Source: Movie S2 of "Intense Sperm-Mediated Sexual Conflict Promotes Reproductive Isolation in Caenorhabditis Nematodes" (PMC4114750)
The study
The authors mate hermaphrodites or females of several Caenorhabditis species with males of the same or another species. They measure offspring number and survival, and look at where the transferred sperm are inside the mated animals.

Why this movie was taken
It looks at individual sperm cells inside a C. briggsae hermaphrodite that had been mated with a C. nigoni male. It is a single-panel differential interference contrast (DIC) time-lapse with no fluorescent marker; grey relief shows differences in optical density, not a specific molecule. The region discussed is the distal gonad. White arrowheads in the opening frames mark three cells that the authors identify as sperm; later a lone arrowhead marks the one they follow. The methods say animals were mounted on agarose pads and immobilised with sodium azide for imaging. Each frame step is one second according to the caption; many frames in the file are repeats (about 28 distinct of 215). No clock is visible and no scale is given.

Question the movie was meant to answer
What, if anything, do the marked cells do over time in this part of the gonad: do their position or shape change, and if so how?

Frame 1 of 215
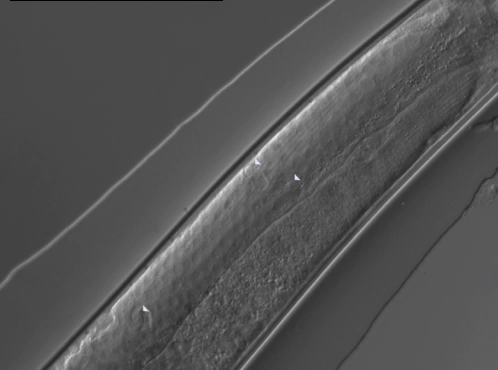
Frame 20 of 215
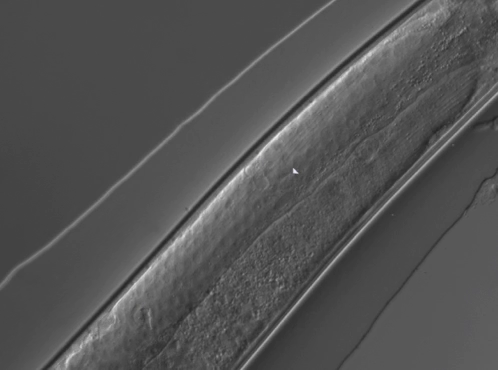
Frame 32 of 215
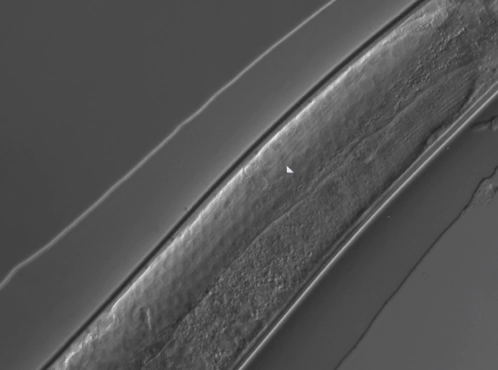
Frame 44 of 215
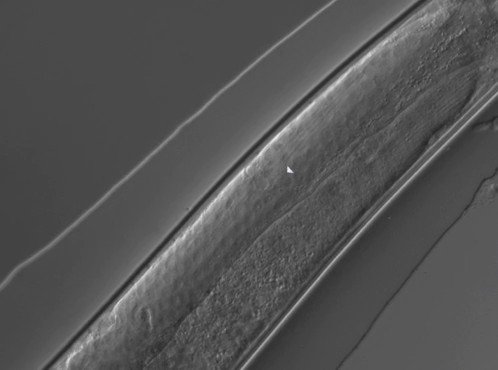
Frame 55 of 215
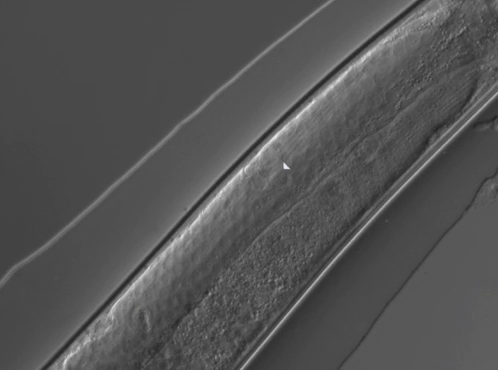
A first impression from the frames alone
An ectopic sperm is motile inside the distal gonad and crosses the germ-cell region to its outer edge. Seen: the arrowhead moves repeatedly toward the body wall while the worm outline and neighbouring germ cells barely shift. The zone of changing cell borders beside it moves the same way, and a rounded then tapered outline appears near the marker by about frames 119-142. Established: Caenorhabditis sperm normally collect at the spermathecae and crawl on an MSP-driven pseudopod. Inference: this sperm is actively invading tissue rather than being passively stranded. No pseudopod is resolved, and DIC alone cannot assign the cell to the C. nigoni male.

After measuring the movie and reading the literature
Foreign sperm crawls within the mated worm's gonad
In one hermaphrodite mated with a male of another species, one of three marked stray sperm glides across the distal gonad to its edge while the surrounding germ cells stay still, just as the authors themselves show in Figure 4G.

Not testable here: depth, sperm identity, a pseudopod, and a control mating at this magnification. What follows concerns one cell in one animal.

A Caenorhabditis sperm normally stops at the spermatheca. Here three marked sperm lie in the distal gonad of a C. briggsae hermaphrodite mated with a C. nigoni male, and one of the three crosses it.

The movie has 16 main image states, registered to within 0.6 px. The white arrowhead is the authors' overlay, so I masked it. Kymographs show a bright cell border and dark companion sliding toward the body wall at about 2.4 px per step through stationary germ-cell bands. Lines elsewhere give contrast of at most 1.05, against 7.9 on the path. None of 32 germ-nucleus spots moves more than 2 px, and the neighbouring marked sperm stays put. Focus jumps only at frame 166, after the claimed interval.

Some results are less tidy. The third marked cell also shifts about 7 px before its match fails; one neighbouring lane gives mixed speeds; other places change too. The round-to-tapered outline was judged by eye.

So translocation is seen, and self-propulsion is a strong inference. 'Invading tissue' is not shown. Muscle-like striations are in focus beside the path and the authors write of crawling 'transversely around' the gonad, so it may move over or just beneath the surface. Whether it exits after frame 154 cannot be told.

Movie S1 helps little. One labelled sperm outside the gonad clearly travels, and none of 185 tracks in the same-species panel does. But my count of moving tracks in the cross-species panel, 7 of 43 against 1-4 in shuffled time, becomes 5 of 63 against 4-8 at a lower threshold, so it is not evidence.

None of this is new. Figure 4G is this very sequence, with a sessile sperm drawn as reference; the text gives frequencies and discusses amoeboid movement through the basement membrane. The nearest other paper scores the same invasion in C. elegans hermaphrodites.

One loose end: at the stated one second per step and an inferred scale, the sperm would run at 60-80 microns/min, against 8.6 for normal C. elegans sperm. With Methods and Movie S1 giving conflicting intervals, a wrong time step is likelier than exceptional speed. A time-stamped, calibrated recording would settle it.

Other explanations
1. Focal-plane change giving an apparent shift: about 3%. For: focus jump at frame 166 and mild earlier drift. Against: 0 of 32 germ spots move over 2 px; controls give no streak. A slanted object in a slowly changing focus is not fully excluded without a z-stack.
2. Worm or stage drift, or gonad contraction: about 1%. Against: residual 0.6 px or less, neighbours fixed.
3. Arrowhead overlay only: rejected; motion persists with arrowheads masked and on lines beside them.
4. Crawling on the gonad surface versus through germ-cell tissue: undecided, leaning to the surface (about 65:35).
5. The cell is not a sperm: about 3%; no label in this movie.
6. The sperm leaves the gonad at the end. For: a gap and a small body between gonad and body wall in frames 154-215. Against: a similar margin change at the lower left and the focus jump. Cannot be told.

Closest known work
PMC4114750 (source, opened): the same cell and motion, figured and described. Nothing in the main claim is left as new.
PMC6288822 (opened, passages): C. nigoni sperm in the distal gonad and body cavity of C. elegans hermaphrodites, scored by region; same phenomenon, no single-cell track in the passages read.
PMC4114837 (opened, passages): commentary on sperm invading the ovary and crossing basement membranes.
PMC3561059 (opened, passages): normal C. elegans sperm in the uterus crawl at 8.6 microns/min; different species and site.
PMC4400581 (opened, passages): C. elegans sperm crawl with a pseudopod; larger sperm crawl faster in vitro (citing earlier work).
Left over: only an uncalibrated speed estimate.

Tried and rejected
The authors' arrowhead as a tracker (masked instead). Focus drift as the cause (local references stable). Gonad-edge deformation or exit by the sperm (focus jump, similar margin change elsewhere). Counting moving spots in Movie S1: my first count (7 of 69) is withdrawn as evidence because time-shuffled data give similar counts at one threshold. Printed scale bars as calibration (Movie S1's 22-px bar labelled 100 microns would make the worm about 245 microns wide). Searches on azide and sperm motility and on sperm speed across species gave nothing directly usable.

